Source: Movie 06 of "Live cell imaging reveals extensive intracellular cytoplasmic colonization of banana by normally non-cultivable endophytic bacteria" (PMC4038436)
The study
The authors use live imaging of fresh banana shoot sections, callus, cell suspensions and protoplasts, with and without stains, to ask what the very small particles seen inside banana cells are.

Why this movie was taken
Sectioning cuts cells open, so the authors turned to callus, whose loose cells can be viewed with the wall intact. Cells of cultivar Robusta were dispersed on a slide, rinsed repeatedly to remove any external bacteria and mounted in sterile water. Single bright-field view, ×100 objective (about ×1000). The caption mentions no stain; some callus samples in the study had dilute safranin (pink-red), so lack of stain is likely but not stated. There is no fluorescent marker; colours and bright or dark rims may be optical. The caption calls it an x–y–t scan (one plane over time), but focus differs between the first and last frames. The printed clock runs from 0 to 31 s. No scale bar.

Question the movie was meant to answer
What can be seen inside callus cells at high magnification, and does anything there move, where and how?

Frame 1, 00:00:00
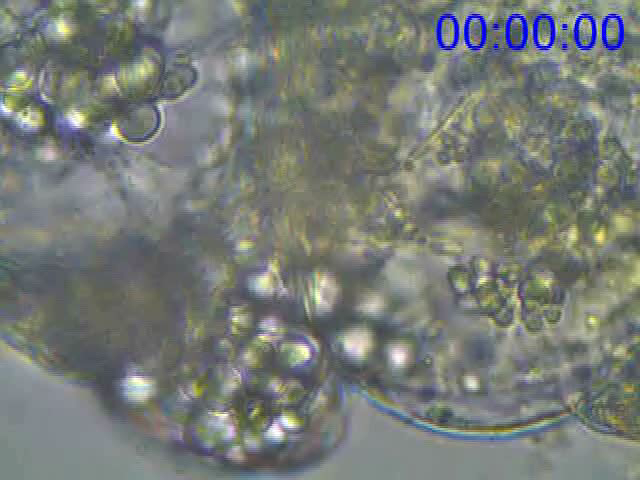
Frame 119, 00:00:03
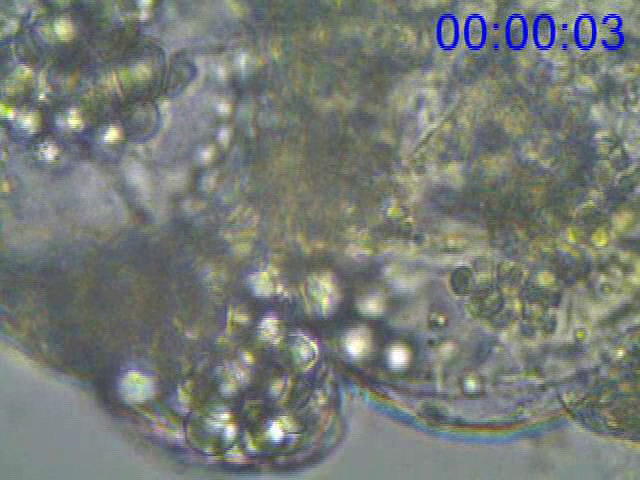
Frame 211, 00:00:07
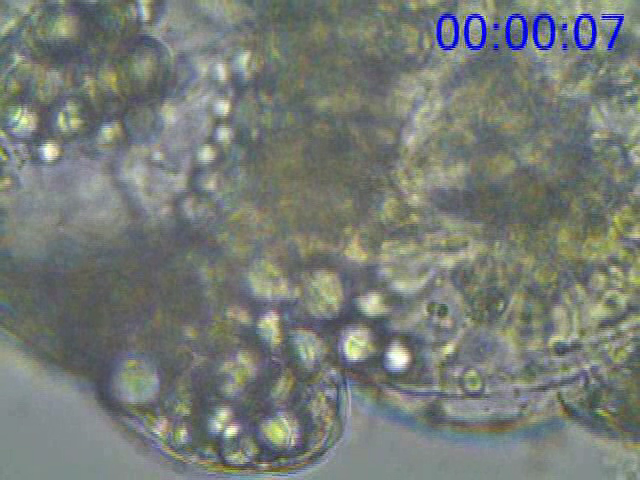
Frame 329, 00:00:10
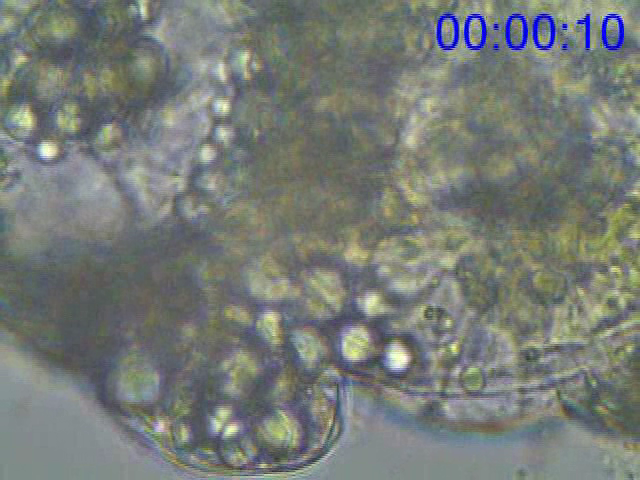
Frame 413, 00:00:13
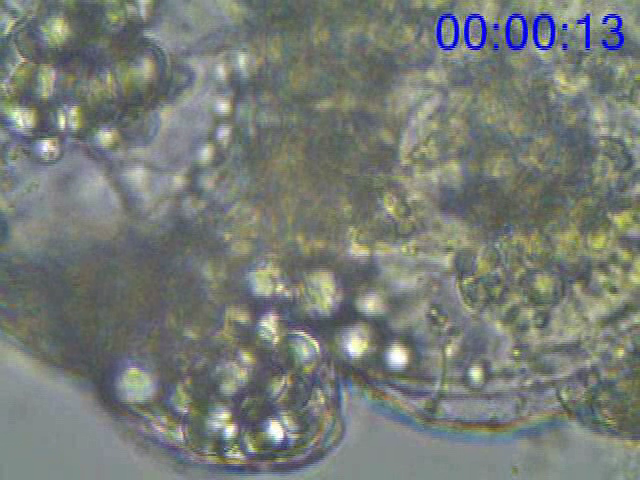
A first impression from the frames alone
One small refractile body travels steadily for about 17 s past stationary neighbours, then slows. Seen (notes and frames): the body covers about five cluster-member widths in nearly one direction, while the edge-cell bodies, the close pair and the round body by the wall stay put. It can be followed through contrast reversals. Known: Brownian motion changes direction often, and actin-driven streaming is usually faster and shared by many organelles. Inference: slow transport in a thin cytoplasmic layer, a weak local current, or slow gliding or swimming of a bacterium. This is the clearest evidence of non-random movement in the movie.

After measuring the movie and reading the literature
A speck glides steadily inside a banana cell
In one banana callus cell in one movie, one tiny bright speck glides about 6 micrometres along a smooth curve in 17 seconds while the cell edge stays put, at a speed typical of oil droplets and small organelles in other plant cells; what the speck is and what drives it were not tested.

No test of cause exists for this cell. No dye, inhibitor or fixed control was applied to the body described here, and the paper's drug result, on other preparations, runs against an actin explanation. What follows is one body in one cell in one movie.

A callus cell at the edge of a banana cell group contains round bodies and a grape-like set of granules. One small bright body beside the granules travels from (592,321) in frame 1 to (505,349) in frame 521: 90 px net along a 101 px smooth arc, mean squared displacement growing as time squared (exponent 1.99), with hardly any turning. That track used hand-set waypoints, but a kymograph shows the same streak, and an unguided tracker follows a dark body through the faintest part, f213-349, ending about 5 px away.

Focus is the obvious artefact: it runs out and back, turning near f290. At equal focus on the two passes the body is displaced by 27 to 81 px, while seven of eight reference blocks move under 2 px. Refocusing and drift cannot do that.

The first report needs two corrections. Neighbours are not all stationary: granules rearrange, and the round body shifts 7 px. The body also changes depth, so the late slowing, from about 8 to 3.3 px/s, may partly be movement out of the plane.

Fig. 2C is the same field with a 10 µm bar. If the bar is right, mean speed is 0.40 µm/s. The first reader expected streaming to be faster and shared. In print, plant lipid bodies average about 0.5 µm/s on actin with myosin XI beside oscillating ones, and many other organelles are nearly immotile. I infer ordinary transport of a droplet or small organelle, about 80%. A confined current (10%) and a bacterium (7%) remain. The pure-culture movie does not separate them: bacteria there are also superdiffusive and faster in pixels, at unknown scale.

The paper cites the movie for motile bacteria and measures no movement. No repeat was verified in five other movies, but that search was too loose to count as absence. The motion is real and unplotted; the phenomenon is long known. Its modest use is a caution: this directed motion, in a movie offered as showing intracellular bacteria, can be explained by organelle transport. Tracking such bodies under latrunculin with lipid and DNA dyes would decide.

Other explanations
1. Bacterium moving inside the cell: about 7%. For: small bright core (FWHM 2-6 px); the paper's drug result. The pure-culture movie does not exclude it: bacteria there have MSD exponent median about 1.5, 10-17% above 1.7, and net speeds of 14-18 px/s over 1.2 s or longer tracks, so they too are superdiffusive and move faster in pixels than this body. That test has unknown scale, a different species, possible flow and permissive linking; it decides nothing. Against: no marker identifies this body as a bacterium, and ordinary transport suffices.
2. Passive local current, for example after mounting in water: about 10%. For: cluster members and the round body also shift. Against: the body at (620,352) moves 0.1 px; speed changes along a curved path. A thin confined flow is not excluded.
3. Focus, drift or identity swap: about 3%. Against: focus-matched pairs and the unguided track through the faint stretch.
4. Brownian motion alone: rejected by slope and step cosines and the kymograph.

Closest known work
Nearest: PMC7073070 (opened, passages): Arabidopsis lipid bodies move directionally at about 0.5 µm/s on F-actin with myosin XI while others oscillate. Same: speed and directed travel. Differs: labelled droplets, species and tissue; there the cause is tested, here not. What is left as new is only one unlabelled example in banana callus.
PMC4591342 (opened, passages): organelles and an inert tracer at 0.6-1.5 µm/s, many nearly immotile, Nicotiana leaf.
PMC7912260 (opened, passages): same group's plant cell cultures, motile particles read as bacteria; says motility continued under actin drugs; no track or speed in the passages read.
PMC8967353 (opened, passages): same claim in many plants; no tracking in the passages read.
PMC10346980 (abstract only): pollen-tube lipid droplet movement depends on actomyosin.

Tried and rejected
Rejected: Brownian motion alone, stage drift, refocusing. My earlier argument that pure-culture bacteria only jitter is withdrawn: a check gives exponents near 1.5 and higher pixel speeds. Automatic straight-track counts are not used as repeats, because focus flares and links in defocused texture pass the filter. A check returned nothing and was rerun. The first tracker settings found only 4 usable tracks in movie 2 and were replaced. Not tested: an unguided track over the whole path, and verification of the other listed tracks.

